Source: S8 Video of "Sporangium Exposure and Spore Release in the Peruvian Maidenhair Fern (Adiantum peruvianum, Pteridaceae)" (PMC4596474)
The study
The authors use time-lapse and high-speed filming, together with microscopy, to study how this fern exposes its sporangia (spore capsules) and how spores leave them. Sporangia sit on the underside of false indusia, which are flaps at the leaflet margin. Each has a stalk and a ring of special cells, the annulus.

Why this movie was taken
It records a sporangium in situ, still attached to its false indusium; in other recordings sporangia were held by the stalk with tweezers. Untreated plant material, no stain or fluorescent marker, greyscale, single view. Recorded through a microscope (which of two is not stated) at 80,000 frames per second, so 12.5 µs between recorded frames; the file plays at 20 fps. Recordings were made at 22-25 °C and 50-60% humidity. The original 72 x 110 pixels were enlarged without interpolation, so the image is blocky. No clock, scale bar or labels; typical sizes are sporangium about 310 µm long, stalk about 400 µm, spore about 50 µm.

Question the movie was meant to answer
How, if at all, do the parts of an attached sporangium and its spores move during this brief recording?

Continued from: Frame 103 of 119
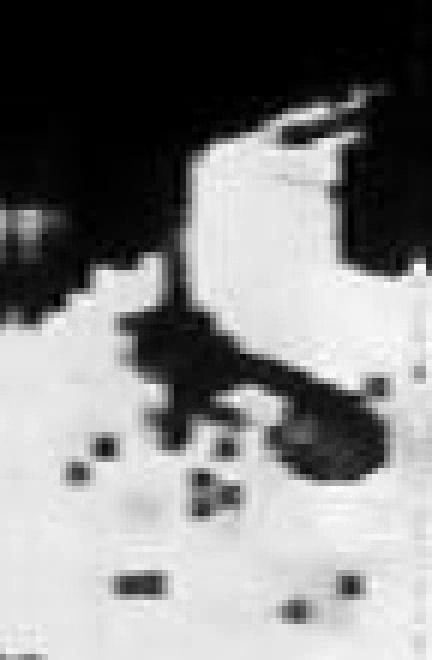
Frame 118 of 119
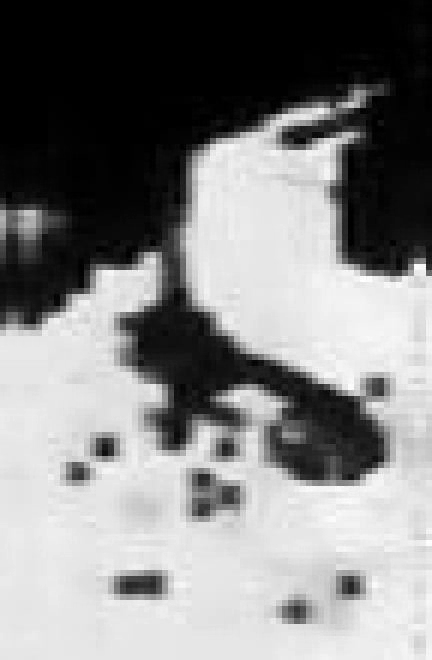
The stalk is damping out the last of the recoil, and the sporangium is almost at rest. The far lobe sinks slightly outward and stalkward until about frame 110, by about half a spore diameter, then lifts back by about a third. The near lobe goes with it, about two-thirds as far, and neither exceeds roughly 0.3 m/s. This turn comes about 11 frames after the last, so the period stays near 0.3 ms, as expected of a lightly damped elastic stalk. The far lobe's swing is no smaller than the one before it, so a little annulus closing may be added, but the difference is near the limit of what can be resolved.

The paler patch low in the far lobe returns as the lobe sinks, as on earlier swings, and fades after the turn. Tilt of the open, largely emptied cup probably explains it.

No spore leaves in this interval, and those shed earlier stay in place. Visible dispersal was thus confined to the snap and first recoil swings. The lobes stay apart along the tilted arm; other recordings from this study show the annulus finishing its closure more slowly, over milliseconds and longer, which this brief recording could miss.

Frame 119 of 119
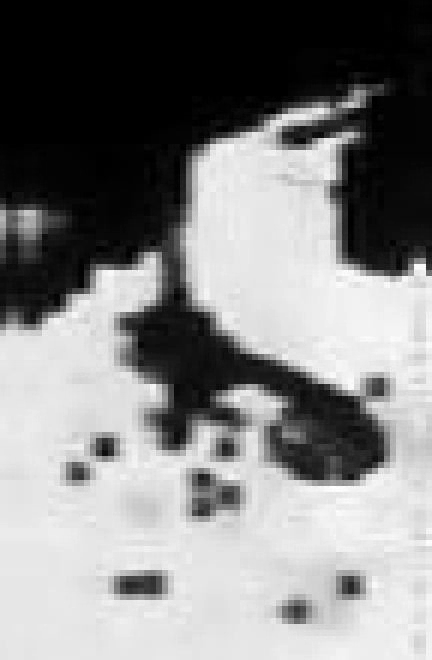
The sporangium shows no visible change in this last 12.5 µs: both lobes, the tilted arm, the stalk and the indusium keep their places, and no spore leaves. This does not prove complete rest, because residual swinging at 0.1 m/s would move the capsule only about 1 µm, too little to see. The far lobe still lets more light through than before the snap, with persistent paler patches, so it has probably lost most of its spores; the near lobe stays dark, and may still hold some or may simply be thicker.

The recording therefore ends about 1.2 ms after the snap began, with the capsule still open along its arm, probably the annulus. Most of that time went into recoil on the bending stalk; the fast annulus motion took only tens of microseconds. Cavitation remains the likely trigger by comparison with other ferns, but no bubble was resolved here. Whether the annulus later closes further is left open by this recording.

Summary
The sporangium works as a spring-loaded catapult on a flexible stalk. In other ferns, drying annulus cells bend the capsule open and store elastic energy until cavitation releases it (PMC4959704). Here the open capsule holds still for about 0.3 ms, then snaps: the arm, probably the annulus, turns by about 50° in 25 µs (frames 26-28). The far lobe moves at roughly 5-8 m/s at first, reverses by frame 30 (0.36 ms), and spores fly on at about 5 m/s, many at or beyond the edge of view. This lobe then lets more light through than before, so it has probably emptied. The near lobe sheds spores by frame 32 (0.39 ms). The lobes draw together around frames 37-39 (0.45-0.48 ms), probably by annulus rebound.

The stalk then acts as a spring. The capsule swings with a period of about 0.28 ms, losing roughly half its amplitude each cycle at first, and releases slower spores at about 1.5-2 m/s around the turn at frames 43-48 (0.53-0.59 ms). By 1.48 ms it is almost at rest. It has partly closed: the far lobe lies lower, and the gap between lobes is narrower than at the start.

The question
The movie answers this clearly for gross motion, and only partly for mechanism. Frames 26-32 show the snap, reversal and first ejection. Frames 33-48 show return, partial closing and secondary release. Frames 48-118 show damped swinging on the bending stalk. Freed spores fly on separate courses, mostly away from the indusium, some stalkward, while about ten resting spores stay fixed to within about 1 µm. The indusium is nearly still: parts of it, and the upper stalk, creep by 10-15 µm after the snap without swinging back. The silhouette hides annulus cells and bubbles, so cavitation is inferred. Speeds are two-dimensional and scaled to an assumed 50 µm spore; the main launch speed is close to the 5.0 m/s peak reported for this species (PMC4959704).

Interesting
1. Recoil gives a second, slower release. Spores leave as the swinging capsule reverses (frames 39-50), so an elastic stalk could broaden dispersal directions. I am fairly sure of the timing, less of the cause. Test: compare spore speeds and directions from free and rigidly clamped stalks, filmed from two angles.

2. A body about four spore diameters long and two wide parts from the near lobe as it swings back and drifts toward the indusium at a steady 1 m/s, turning (frames 37-59, clearest in 48). It could be a spore clump or torn capsule wall; clumping would affect how far spores travel and whether gametophytes grow close together. I am sure it moves, unsure what it is. Test: collect ejecta and examine them by microscopy, with sharper filming.

3. The capsule ends partly closed after a snap of tens of microseconds. Other recordings from this study, of sporangia held with tweezers, show the annulus closing on slowly over milliseconds and longer; in other ferns, slow water flow through annulus walls delays full closure. I am fairly confident that closure is incomplete here, but any slow part is too small to separate from the last swings. Test: film an attached sporangium for seconds afterwards, varying humidity, with annulus cells resolved.

